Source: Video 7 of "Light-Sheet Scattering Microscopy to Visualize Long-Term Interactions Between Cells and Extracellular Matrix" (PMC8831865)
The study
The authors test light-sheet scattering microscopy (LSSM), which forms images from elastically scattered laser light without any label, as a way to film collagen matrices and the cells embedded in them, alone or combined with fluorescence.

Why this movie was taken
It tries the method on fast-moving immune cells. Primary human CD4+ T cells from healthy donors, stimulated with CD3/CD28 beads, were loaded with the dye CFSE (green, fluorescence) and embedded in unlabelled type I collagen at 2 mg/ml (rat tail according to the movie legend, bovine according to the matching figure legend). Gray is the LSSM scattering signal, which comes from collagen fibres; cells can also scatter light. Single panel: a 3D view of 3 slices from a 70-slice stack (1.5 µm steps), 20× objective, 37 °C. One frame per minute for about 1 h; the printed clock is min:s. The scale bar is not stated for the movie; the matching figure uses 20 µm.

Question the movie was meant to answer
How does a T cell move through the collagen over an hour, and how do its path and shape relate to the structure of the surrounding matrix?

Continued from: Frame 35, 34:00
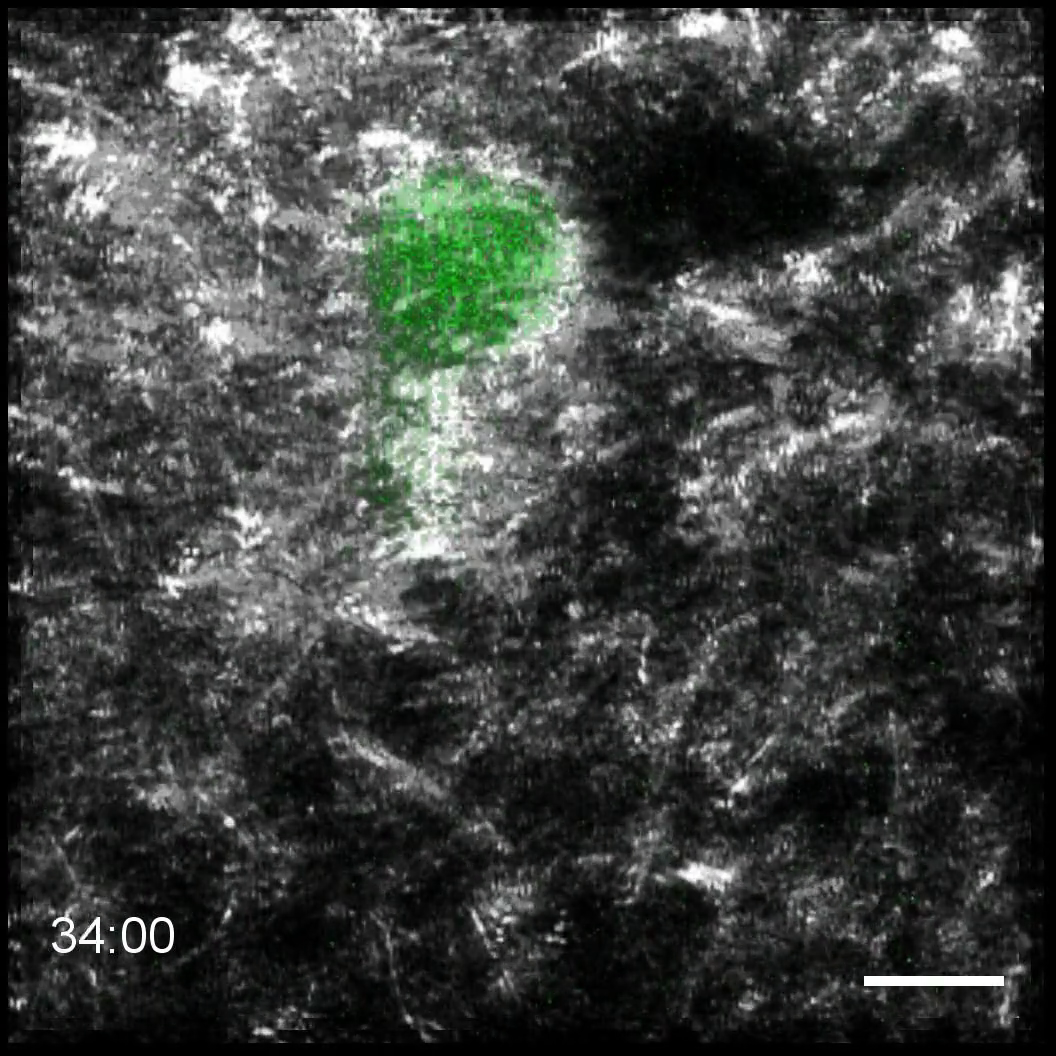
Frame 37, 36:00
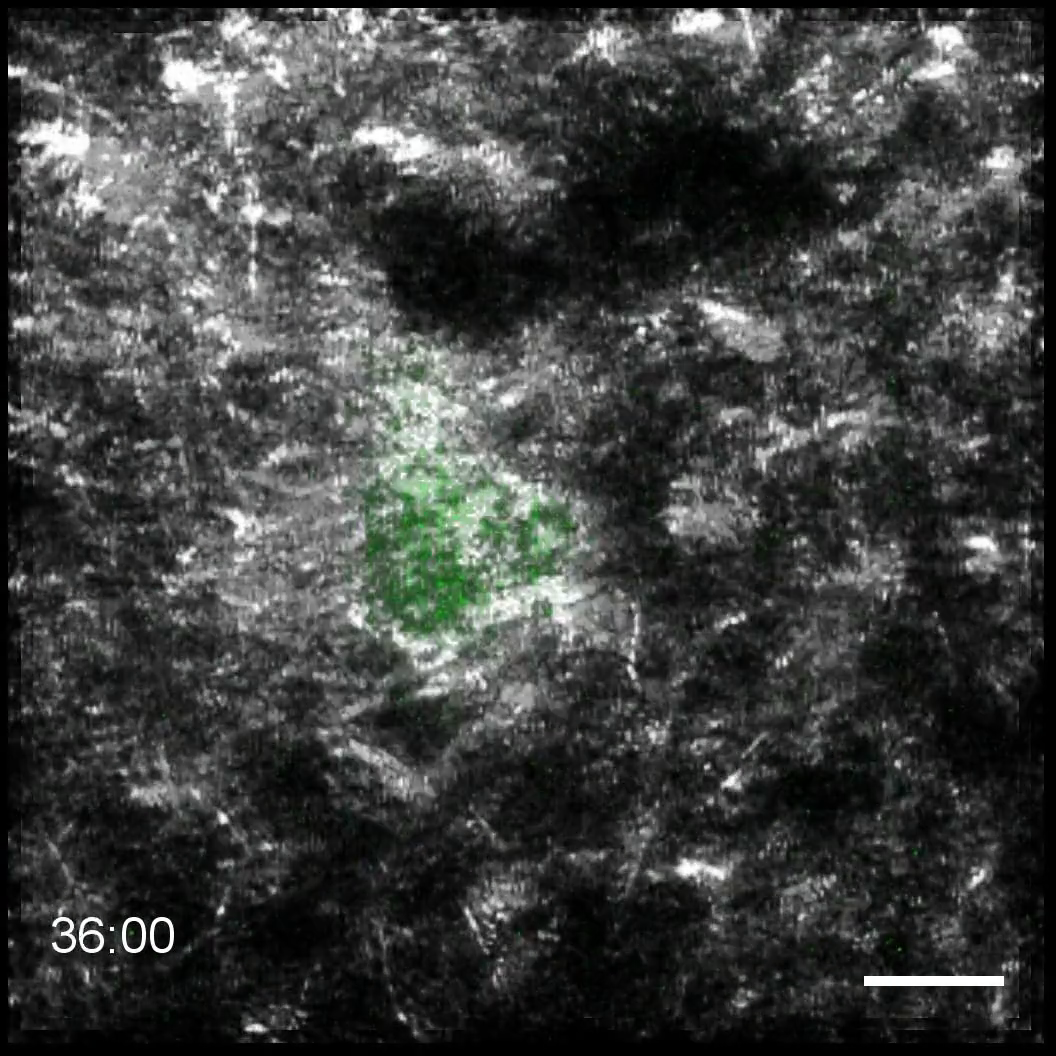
The T cell commits to the sideways route, moving its whole body through the collagen in two minutes, its largest displacement so far. Protrusion comes first: by 35:00 the process is thicker and its tip has gained about 5 µm (10 µm bar), covering a small dark gap that lay just ahead, while the body shrinks. The rear then follows by about 12 µm in the next minute, leaving a thin tail with dimmer CFSE behind a broad front. This sequence suggests cytoplasm pushed forward by myosin II contraction at the rear. Yet CFSE in these slices also halves, so part of the cell has probably tilted or moved out of them. The nucleus presumably passed the neck too, so my 34:00 guess that the gap was too narrow for it now looks wrong.

The vacated site becomes a body-sized dark hollow joined to the fibre-poor space. The cell is no longer level with it, so its own shadow cannot explain the darkness, and with little fibre drift this strengthens the idea that the cell leaves open channels. Fibres level with the cell, mainly on one side, change their look as it passes, more likely because its body bends the light sheet than because the gel moves. A new side lobe and a strongly scattering rim, cell edge or displaced collagen, mark the front.

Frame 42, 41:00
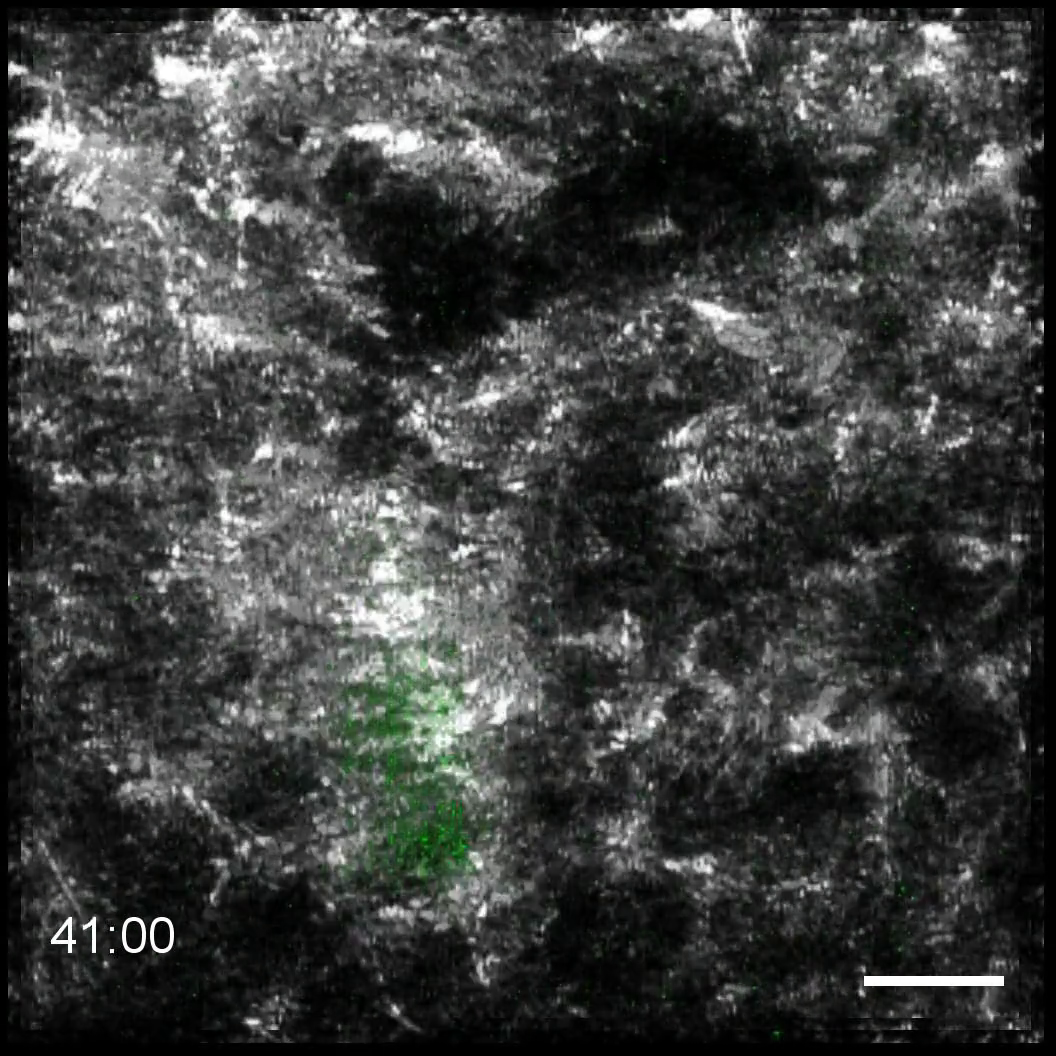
The T cell keeps going along its new route, but in steps, squeezing through the collagen as an hourglass instead of a compact body. The side lobe is gone by 37:00, while the main front surges about 8 µm in that minute (10 µm bar), filling the small dark gap ahead. A strongly scattering waist, where CFSE drops to about half, then links front and rear lobes, probably at a tight passage with the nucleus yet to cross. In other work T-cell nuclei take an hourglass shape in collagen [PMC8416057], although here the nucleus is unlabelled and uneven depth could also split the signal.

The front spreads sideways with little further gain at 38:00, slips back about 2 µm at 39:00, then advances roughly 7 µm by 41:00. The rear lobe loses most of its CFSE by 40:00, as contraction driving cytoplasm through the neck would produce. That is only part of it, because total CFSE in these slices falls to about a quarter of its 36:00 level by 40:00 and then doubles as the front brightens. Much of the cell is therefore probably travelling above or below these slices, although light loss could also dim it. Bright material behind may be a thin tail or collagen.

The hollow vacated earlier stays open with little fibre drift, and a new dark gap appears behind the tail, supporting a lasting track over a passing shadow.

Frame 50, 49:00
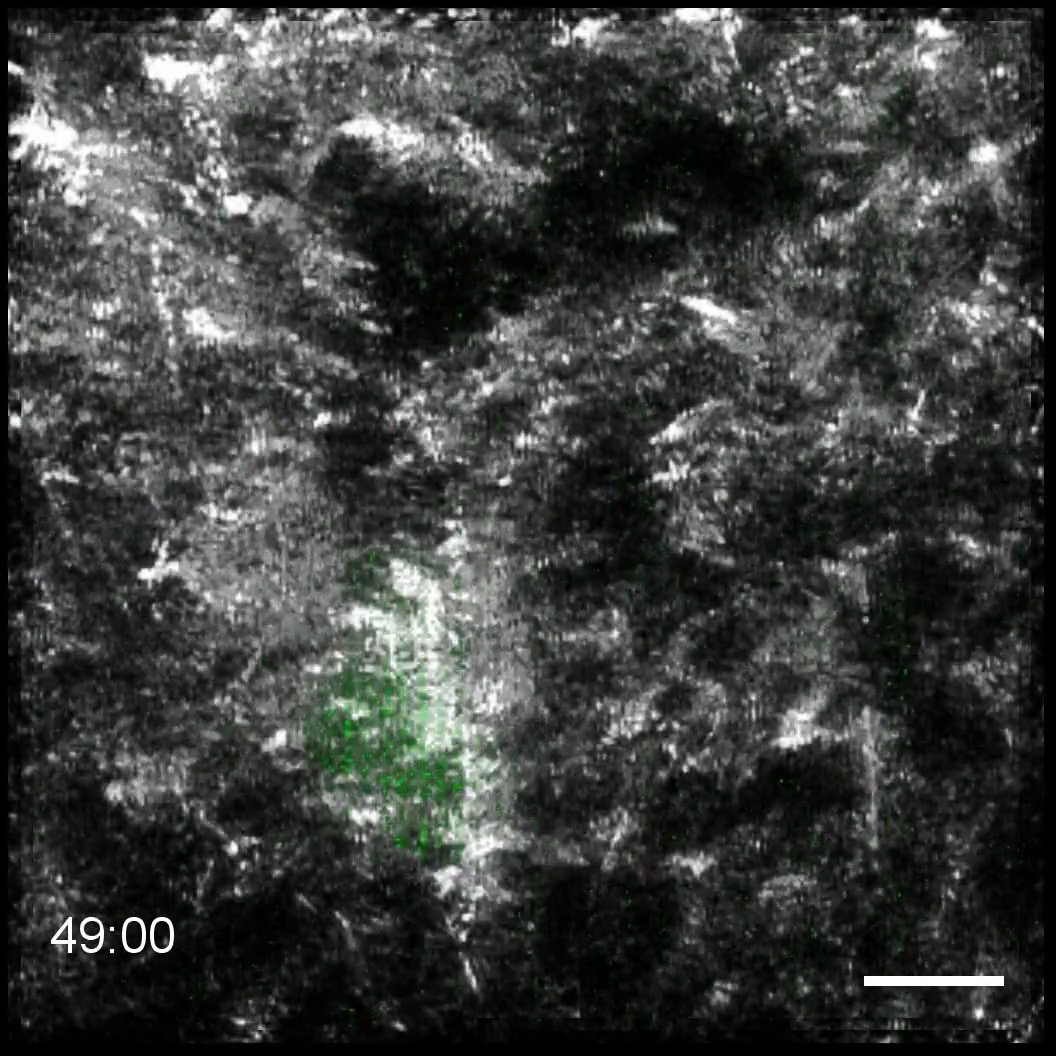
The T cell stalls on its sideways route and holds its ground as a broad wedge, still remodelling its edges, before its rear begins to push back the way it came. By 42:00 its front has pulled back about 5 µm (10 µm bar), and a CFSE-positive process has sprouted from the flank. That process is gone a minute later, and the front narrows and regains most of the lost ground by 44:00, so actin-driven protrusions again seem to compete. From 45:00 the front barely moves, although the body bulges slightly sideways, perhaps because cytoplasm is pressing against resistant collagen; a trapped nucleus is possible but unseen. CFSE stays far dimmer than before the excursion, so much of the cell probably still lies outside these slices.

The bright material behind breaks up by 44:00, favouring a retracting tail over fixed collagen. A dark gap is left there by 46:00 to 48:00, scattering only about half as much as that spot did before the cell arrived, so the cell probably opened it. The rear edge starts outward by 48:00, and at 49:00 a strongly scattering column with faint CFSE reaches about 6 µm back toward that gap. This could be another reversal beginning along the cell's own track, though a depth shift is not excluded. My 41:00 picture of steady stepwise progress was premature.

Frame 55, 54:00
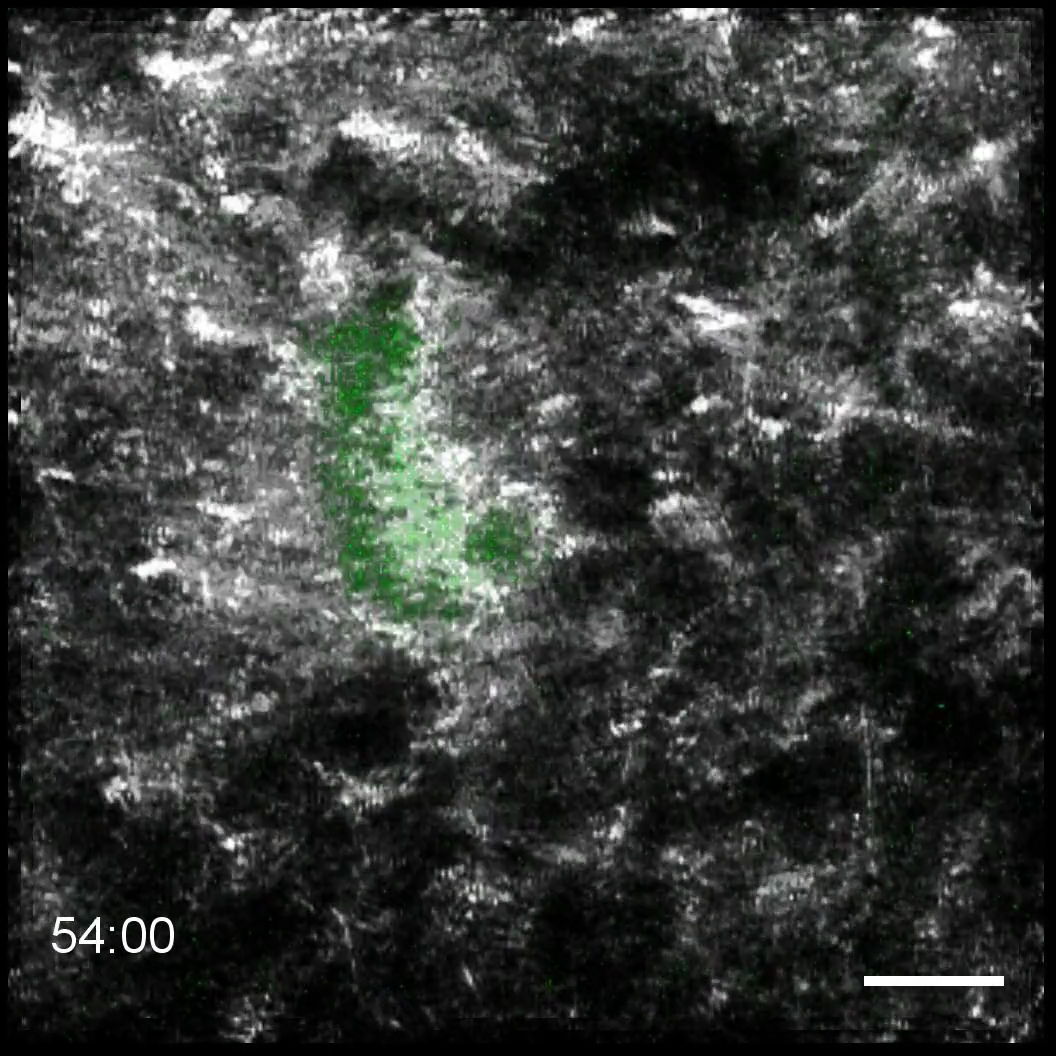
The T cell reverses, crawling back along the track it made and into the near end of the hollow it left earlier. The faint CFSE seen at 49:00 was therefore the new front and not merely a depth shift. This front extends about 11 µm by 51:00 (10 µm bar) while the old front draws in more slowly, so the cell stretches into a long column.

The CFSE splits into two lobes from 50:00, and by 52:00 most of it has moved into the lobe nearer the new front, whose tip slips back about 2 µm. The far lobe then joins the main body by 53:00, withdrawing about 7 µm, as expected if myosin II contraction pulls a lagging rear, perhaps the nucleus, through a narrow neck. From this compact shape, a fresh protrusion surges about 9 µm by 54:00, and CFSE in these slices rises again.

A dark gap opens where the body sat, dimmer than the same collagen was before the cell came, while neighbouring fibres barely move, again supporting a lasting channel. Reused channels probably offer less resistance than intact collagen. Yet a rounded CFSE-positive lobe now bulges from the rear flank, probably a bleb or competing protrusion, so polarity remains unsettled.

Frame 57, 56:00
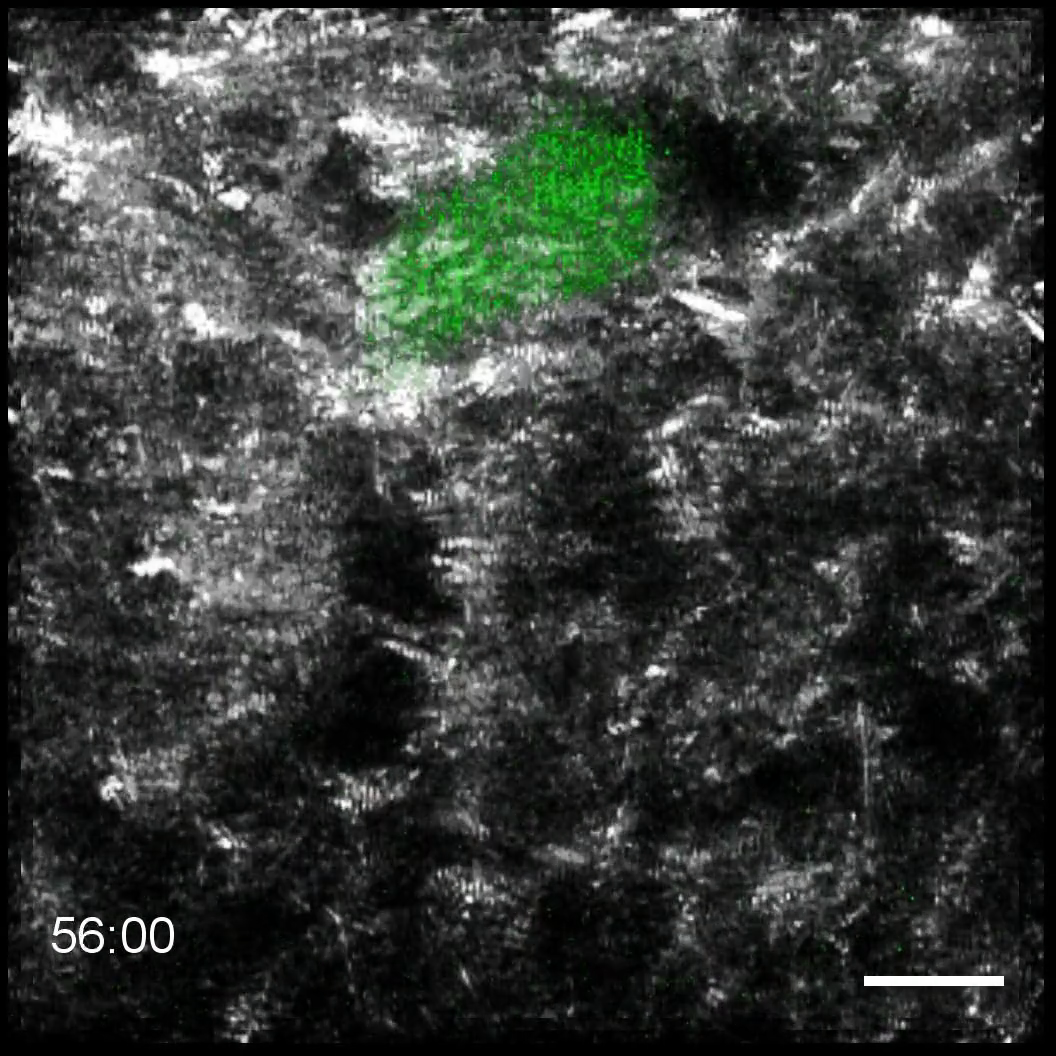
The T cell commits to its return path, sweeping through its old hollow and turning into the fibre-poor space. The side lobe is gone by 55:00, which settles the polarity I left open at 54:00. Meanwhile, the front swells into a broad lobe and gains about 10 µm (10 µm bar), tapering into a narrower rear. In the next minute the front turns and gains about 10 µm more, while the rear advances about 12 µm, so the body becomes a thick wedge. Myosin II contraction is probably driving cytoplasm, and presumably the nucleus, out of the narrow stretch into the roomier hollow.

CFSE now fills part of the space, showing that a cell body fits there, though earlier retreats mean openness alone did not direct it. Total CFSE in these slices rises by more than half, probably because more cell volume lies in them or less light is lost. Dark gaps mark parts of the vacated track while nearby fibres barely move, supporting a lasting but uneven channel.

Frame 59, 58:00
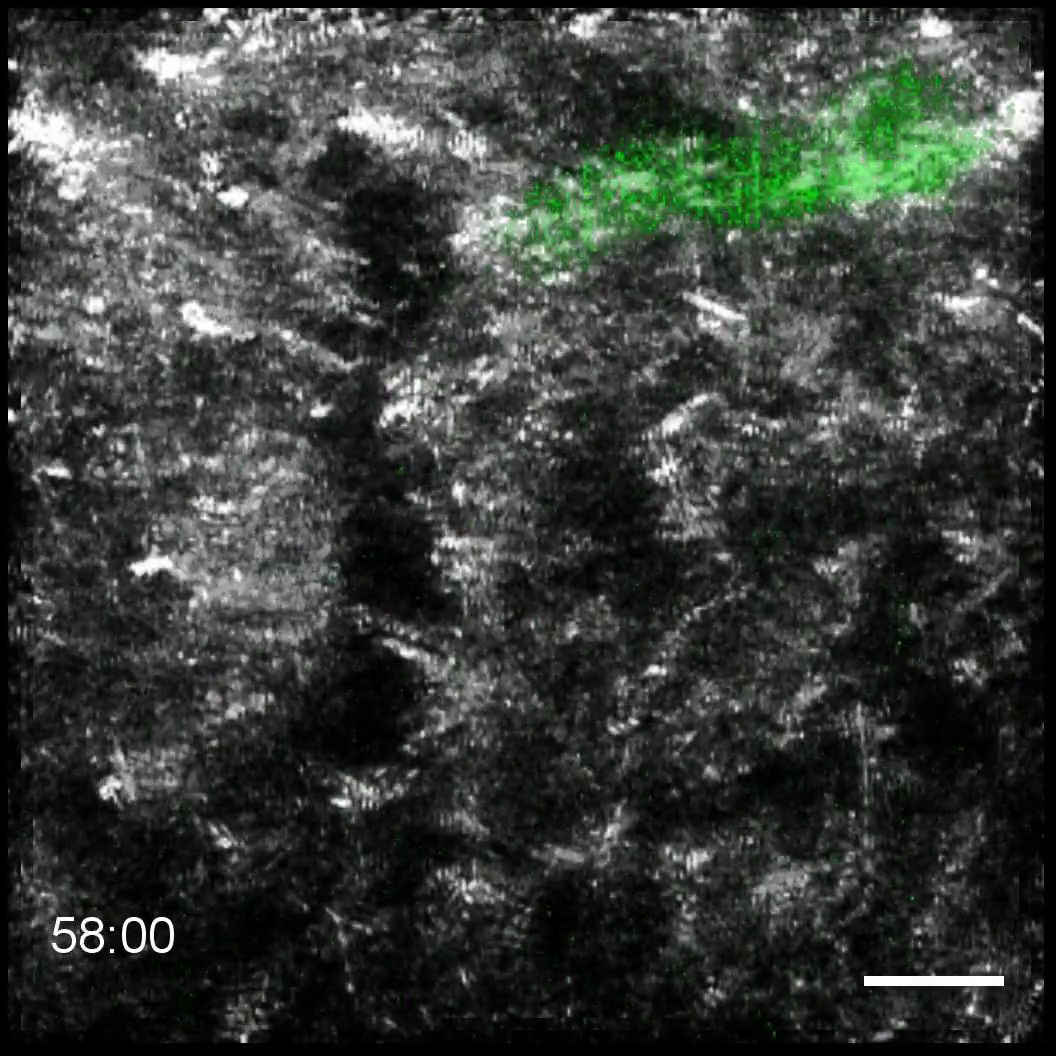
The T cell crosses the fibre-poor space and pushes beyond it, its front outrunning its rear. By 57:00 the front has gained about 13 µm (10 µm bar) and spans the space, while the rear follows by about 9 µm and narrows. In the next minute the front advances a similar distance but the rear moves only about 2 µm, stretching the cell into a column about 40 µm long. A broad side lobe present at 57:00 is gone, while a smaller one appears beside the new front. Actin-driven protrusion probably leads, with myosin II contraction yet to bring up the rear.

The front extends where a fibre bundle bordered the space, nearly parallel to it, so contact guidance is possible, though the bundle may simply wall an easy route.

Behind, dark gaps now link into a nearly continuous trail. Along the sideways route the trail scatters less than half as much as the same collagen did before the cell entered, while the flanks have not dimmed. The cell is no longer level with that stretch, so its shadow cannot be the cause. The cell therefore probably made this channel, by pushing fibres aside or breaking them, instead of finding it open.

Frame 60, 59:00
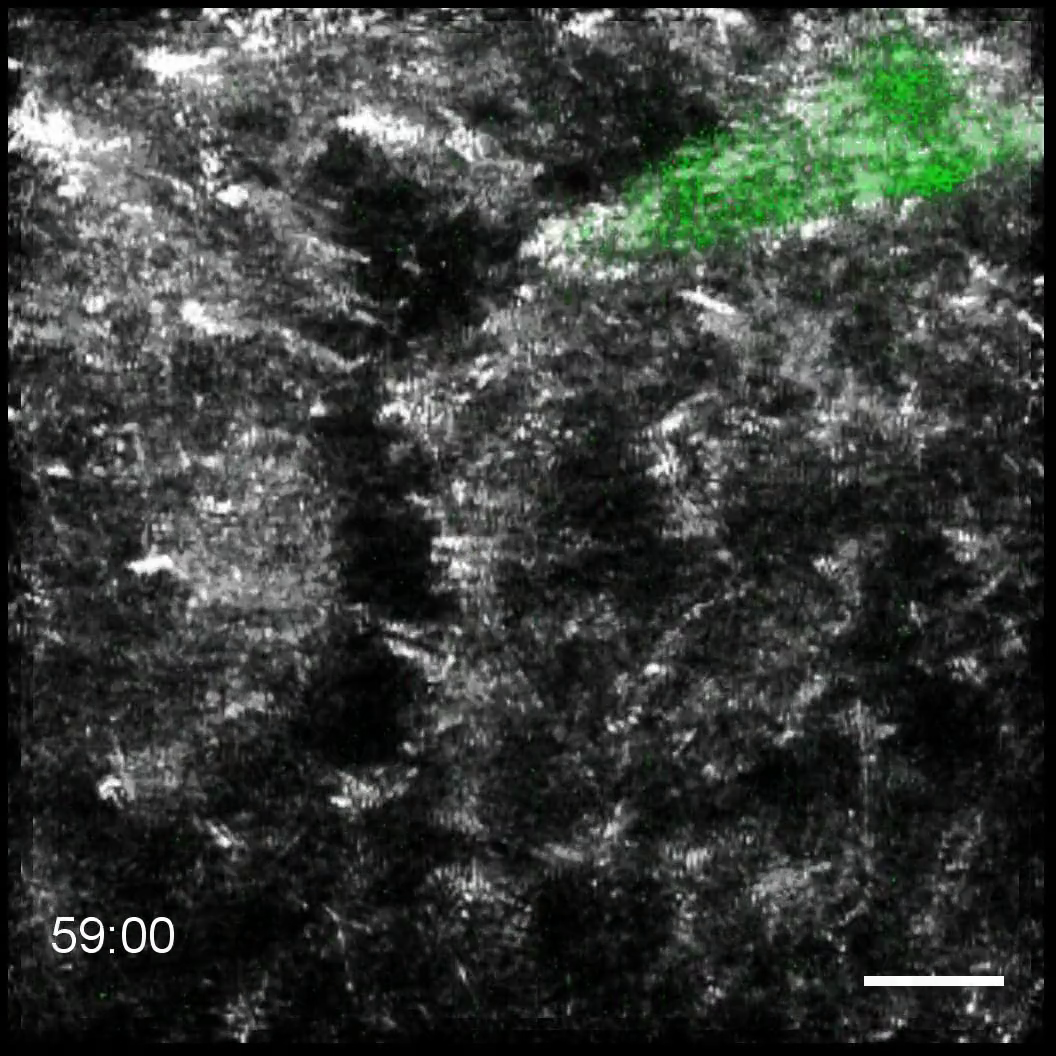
The T cell's rear now catches up, so the column of a minute ago shortens and thickens into a wedge behind a broad front. The CFSE-filled rear advances about 5 to 6 µm (10 µm bar), while the front gains at least 2 to 3 µm before reaching the edge of view, so its true tip may be hidden. This delayed rear movement fits myosin II contraction driving cytoplasm forward. The side lobe beside the front enlarges too, so two protrusions may again be competing.

A strongly scattering, CFSE-poor cap moves with the rear, making cell material, perhaps a uropod, likelier than fixed collagen, though dragged fibres remain possible. Dark space replaces the vacated rear and joins the earlier trail while nearby fibres barely shift, again supporting a lasting channel.

Over the hour, the cell alternated stalls, reversals and surges, reusing its own track. Matrix openings probably ease passage without alone dictating direction.

